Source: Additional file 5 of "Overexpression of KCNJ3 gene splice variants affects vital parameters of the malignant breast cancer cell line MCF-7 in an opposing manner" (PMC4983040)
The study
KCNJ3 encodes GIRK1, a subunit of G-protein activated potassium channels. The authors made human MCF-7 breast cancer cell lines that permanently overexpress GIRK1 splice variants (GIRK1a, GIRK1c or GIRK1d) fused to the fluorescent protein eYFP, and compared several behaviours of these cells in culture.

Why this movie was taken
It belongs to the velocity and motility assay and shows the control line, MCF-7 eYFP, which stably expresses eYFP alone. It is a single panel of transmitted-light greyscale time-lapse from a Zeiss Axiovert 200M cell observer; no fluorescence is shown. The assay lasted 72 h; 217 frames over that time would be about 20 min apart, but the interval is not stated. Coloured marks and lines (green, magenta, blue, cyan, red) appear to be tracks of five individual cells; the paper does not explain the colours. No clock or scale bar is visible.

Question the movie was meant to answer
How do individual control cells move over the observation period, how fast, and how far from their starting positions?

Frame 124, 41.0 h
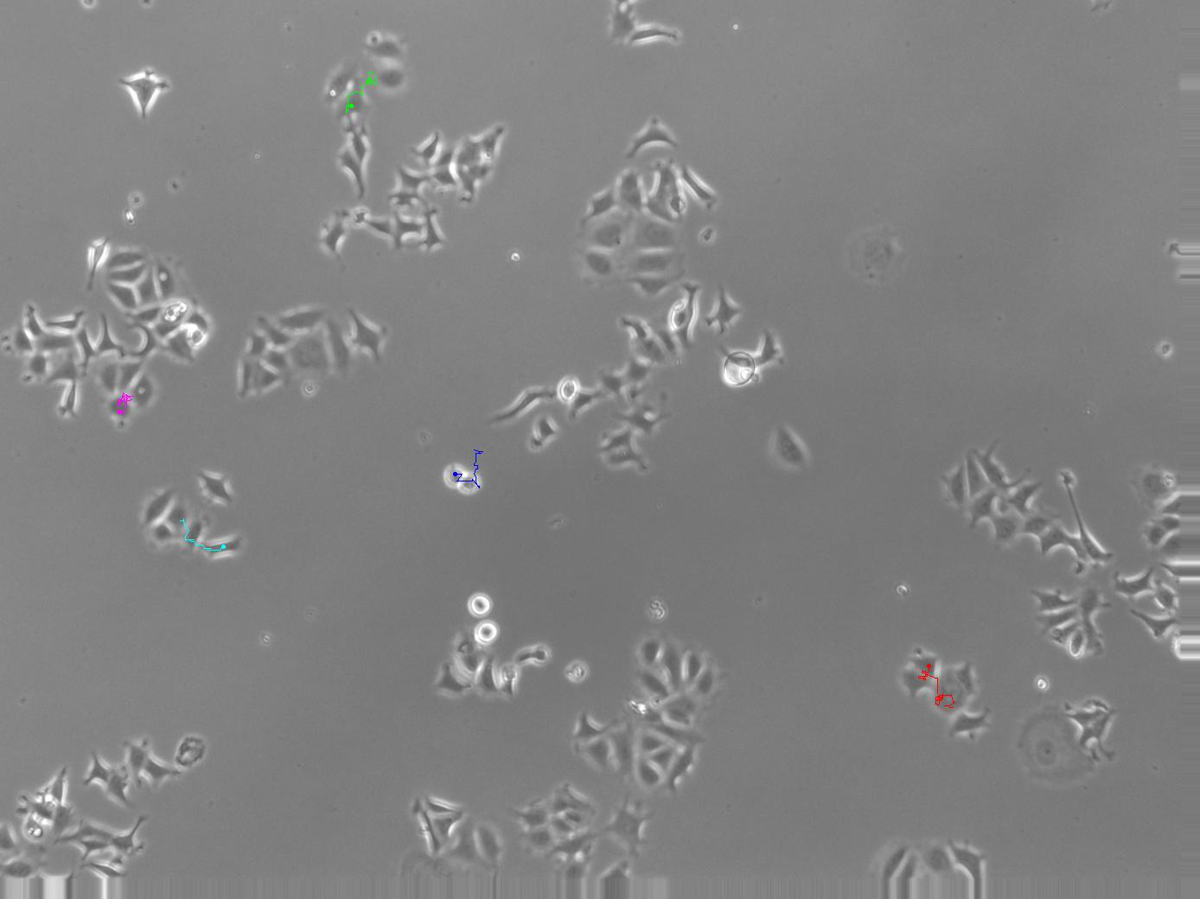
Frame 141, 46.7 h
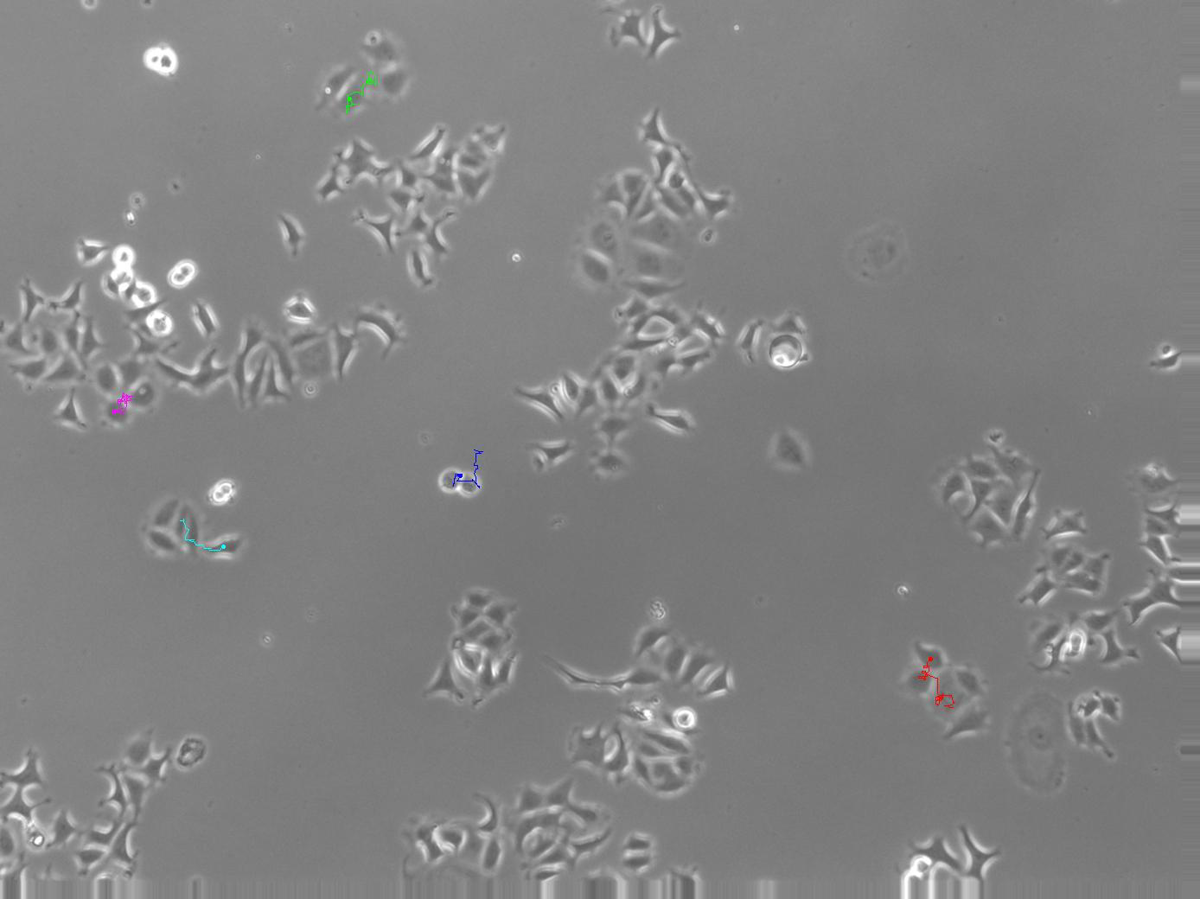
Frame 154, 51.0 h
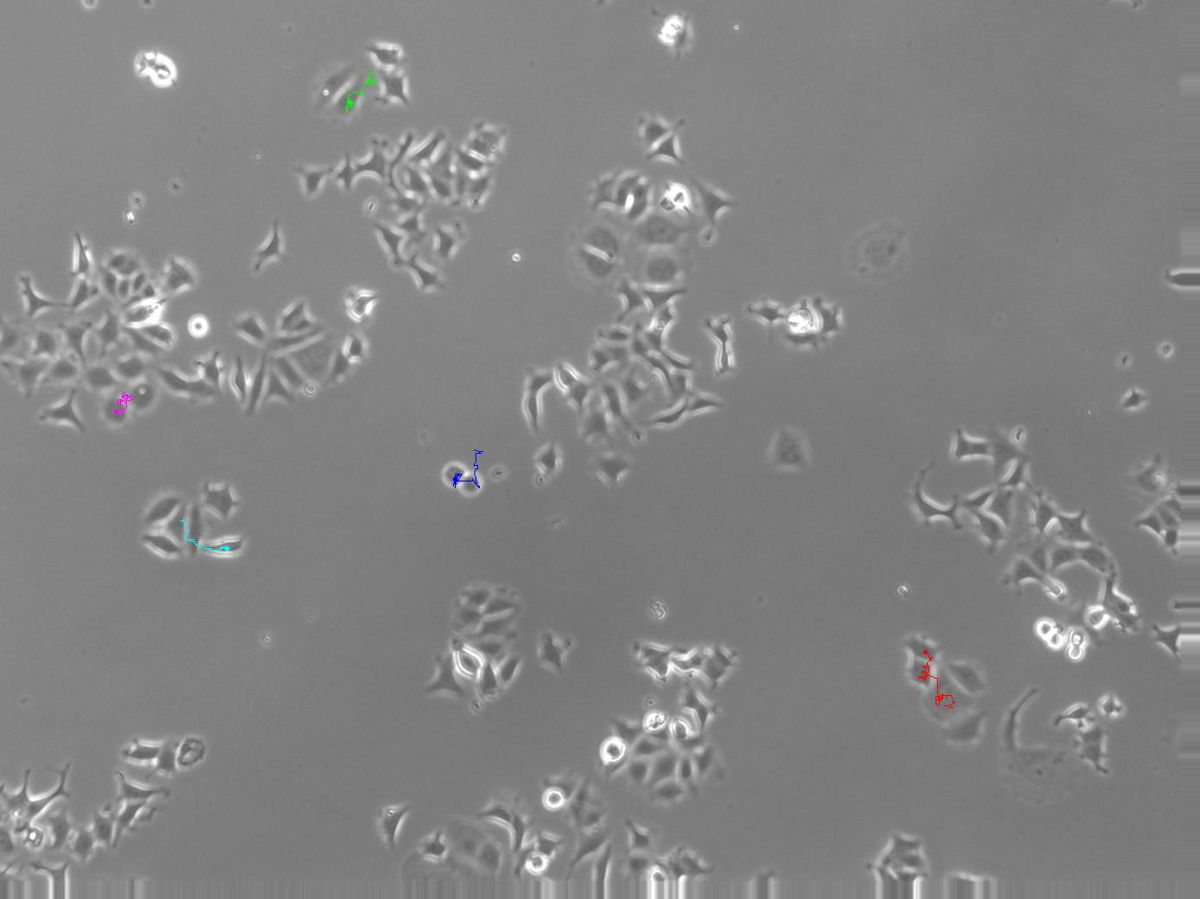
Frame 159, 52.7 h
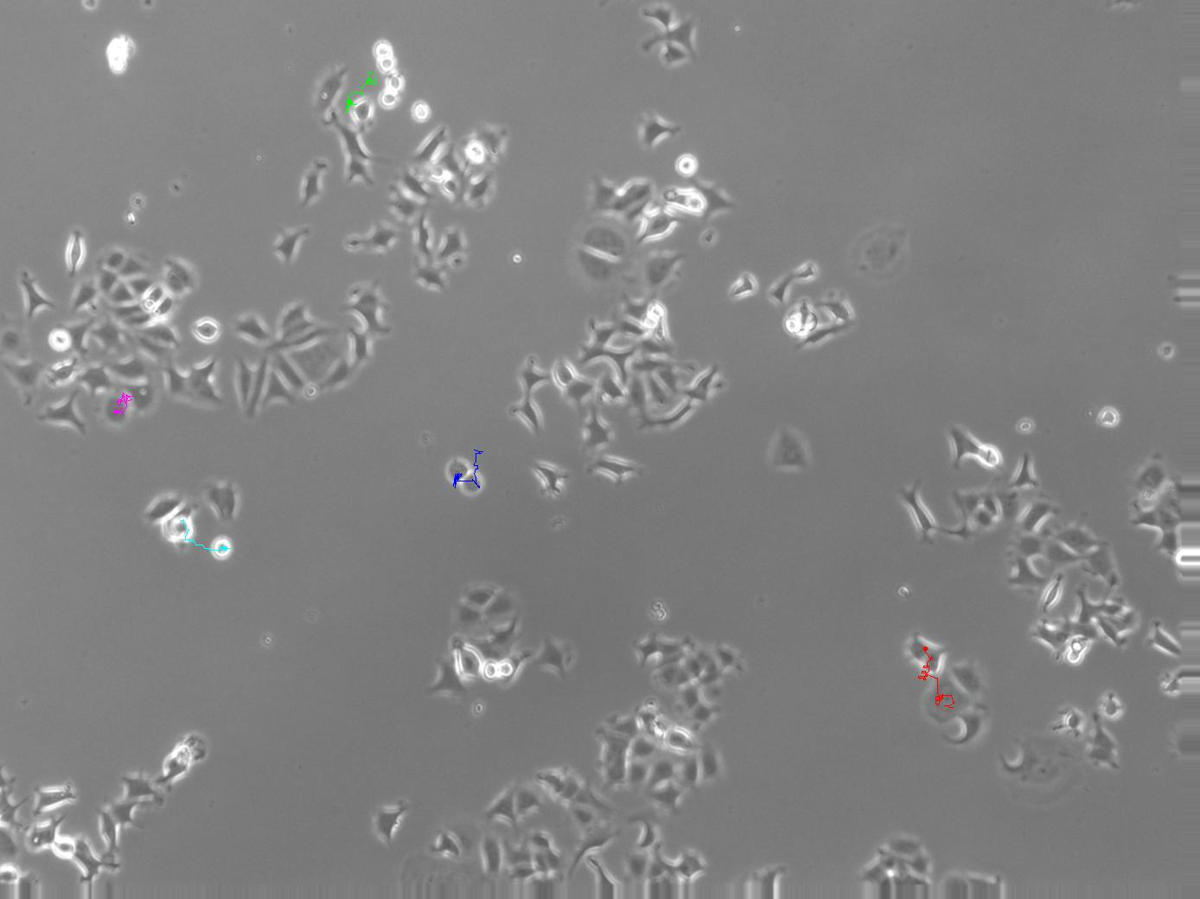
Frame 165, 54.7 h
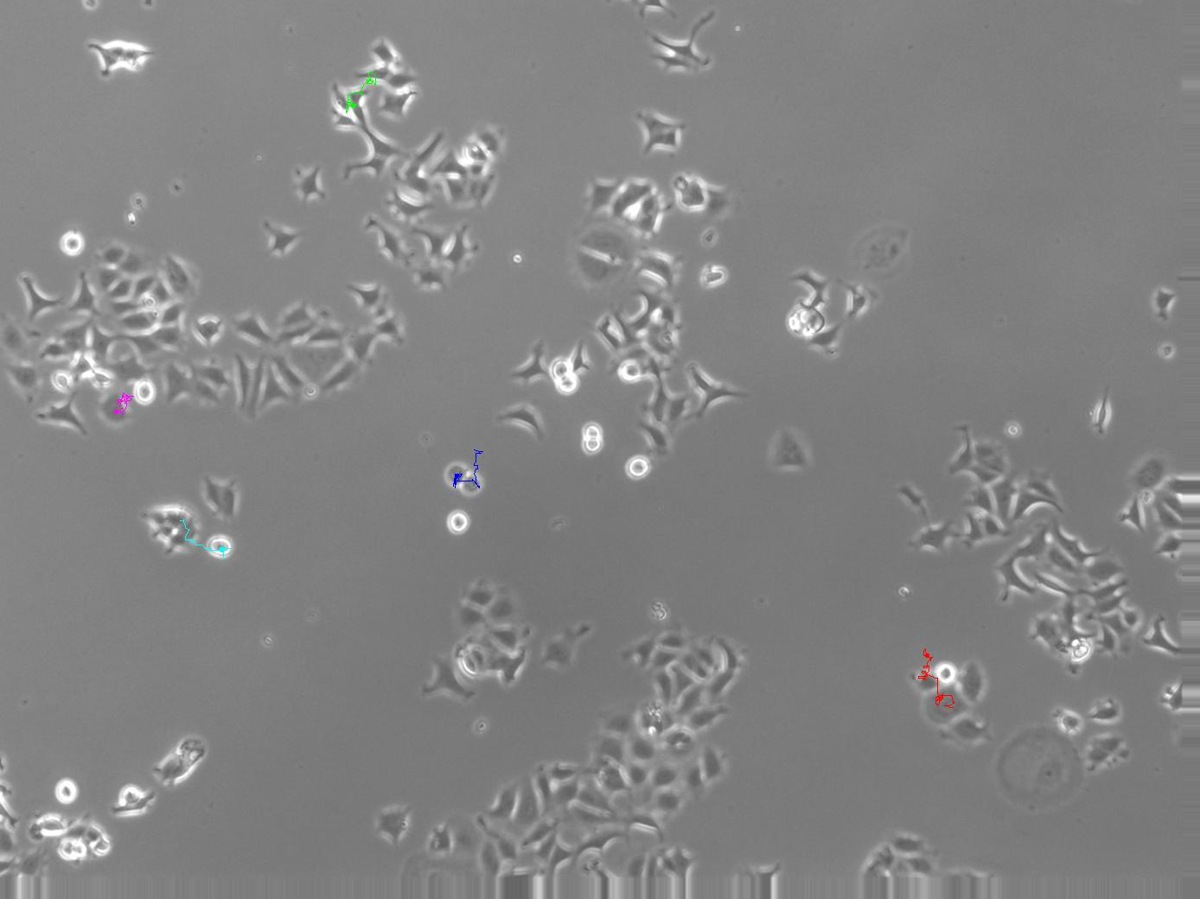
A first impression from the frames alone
A giant disc-shaped cell repeatedly collapses to a crescent and survives. Seen: this cell spreads into a very thin, almost circular disc, then its margin indents and the body gathers into a crescent near 36, 48 and 67 h. It regains a disc after the first two, and after the third it fans out at one end while its tail shortens. The 10-14 h sheet frames also show a curved or ring-like profile there, possibly a fourth episode. The sweep takes less than an hour and recovery takes hours. Inference: slow spreading builds tension until adhesions along one edge fail together, a relaxation-type cycle. A polyploid or senescent state is plausible. Neighbour contact could be the trigger.

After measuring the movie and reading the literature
Flat cancer cell repeatedly snaps into a crescent
One very wide, thin breast cancer cell three times came off the dish from the side facing its neighbours, gathered into a crescent within one to two hours and survived, spreading back into a disc over about four to five hours the first two times; other cells in the same study show similar openings.

What cannot be tested comes first. No contact was added or removed, and no force, adhesion or DNA label was used, so the trigger and mechanism remain inference.

What is seen is clear. A large, thin cell beside the red-tracked colony keeps one nucleus throughout. Three times an opening appears at its margin, the edge sweeps across, and the body gathers into a crescent. Openings start at frames 104-105, 145 and 200; a partial one occurs at 131-136. In 2 of 2 completed recoveries the disc returns after about 3.5-5.5 h. The third is unfinished when the movie ends. No collapse coincides with rounding for mitosis, and the cell survives to the end.

The edge moves 21-35 px per frame, about 1.2-2 µm/min with an inferred scale and an assumed 20 min interval. A full sweep takes 1-1.7 h, longer than claimed. The ring at 10-20 h is a long-lasting gap around a neighbour, not a fourth fast collapse.

The relaxation-cycle idea is only partly supported. Collapse began at 6220-8491 px, yet the disc stayed above 7000 px for 8 h without collapsing, so there is no fixed area threshold. Three events cannot show a period.

Position favours contact. In this cell 4 of 4 openings start 0-5 px from a neighbour, with neighbours near 22-49% of the perimeter. In 3 of 3 other flat cells watched, the opening also starts beside a neighbour. These 7 openings in 4 cells were picked because they were conspicuous. Against this, hours of contact gave only one partial response, two flat cells did not collapse, and an isolated smaller GIRK1a cell formed at least four crescents with no cell touching it. Contact is thus neither sufficient nor necessary in general.

Similar openings occur in both other movies opened, including GIRK1a cells and the wound margin of eYFP cells, so the behaviour belongs neither to one cell nor to the control line.

The paper does not report it in the text read, Figs 5, 7 and 8 or the supplement text. The nearest paper I opened, PMC8577841, shows recurrent local retraction in keratinocytes. PMC5988567 shows adhesion loss at contacts, and PMC7463699 a round-to-crescent change. What is left is the repeated full cycle followed in one very flat MCF-7 cell: a striking new case of a known kind.

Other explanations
(a) Intrinsic relaxation cycle with tension building by spreading, about 30%, may combine with contact: for, fast sweep, slow recovery, and the isolated GIRK1a cell; against, no area threshold (6220-8491 px, 8 h tolerated above 7000 px), and two intervals between three collapses cannot show a period.
(b) A neighbour pulls the margin away, about 15%: for, A; against, no pulling visible in C. Not separable from contact signalling here.
(c) Failed mitosis, under 3%: 0 of 3 collapses with rounding.
(d) Several cells or focus change, under 2%: one nucleus followed, sharp neighbours.
(e) Frame-edge or substrate artefact, under 5%: filler strips lie at the frame border; seen in other fields.
(f) Polyploid or senescent state: cannot be tested, and would not alone explain collapse.

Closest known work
Nearest opened: PMC8577841 (PIEZO1 in mouse keratinocytes; passages read): local retractions that ebb and flow at wound edges and at the rear of single cells. Same: recurrent edge retraction in epithelial cells. Differs: PIEZO1 role shown; no whole-cell disc-crescent-disc cycle in passages read.
PMC5988567 (neural crest contact inhibition; passages read): adhesions disassemble at the cell-cell contact. Same: release on the contact side. Differs: N-cadherin neural crest, collision and separation.
PMC7463699 (spreading Rat2 fibroblasts; passages read): one concave region turns a round cell into a crescent. Same shape change; not repeated.
PMC10338627 (drug-induced giant PC3 cells; passages read): extension and trailing-edge contraction; no crescent cycle in passages read.
PMC5863766 (passages read): rear retraction can break symmetry in Dictyostelium; cites Yam 2007 on keratocytes, which I did not open.
Abstract only: PMC5206284 (bistable lamellipodia), PMC5490010 (cell dewetting).
What is left as new: one very flat MCF-7 cell passing through the full cycle repeatedly, starting beside neighbours in 4 of 4 openings.

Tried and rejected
Texture segmentation merged the disc with neighbours, so areas are hand-fitted; a first set was misplaced and redone (worst at 64, 88, 164). Brightest/darkest-point tracking jumps outside collapse frames, so only frames where the kymograph shows the edge are used. The earlier contact fractions used frames 125 and 142 for D and B; replaced by frames 130 and 144 with several thresholds. My earlier chance figure of 1-2% is withdrawn as post hoc. Rejected: fixed area threshold, mitosis, focus, duplicate frames, uniqueness to this cell, contact as a necessary condition. Searches for the repeated cycle found no direct match; they cover titles and abstracts only.

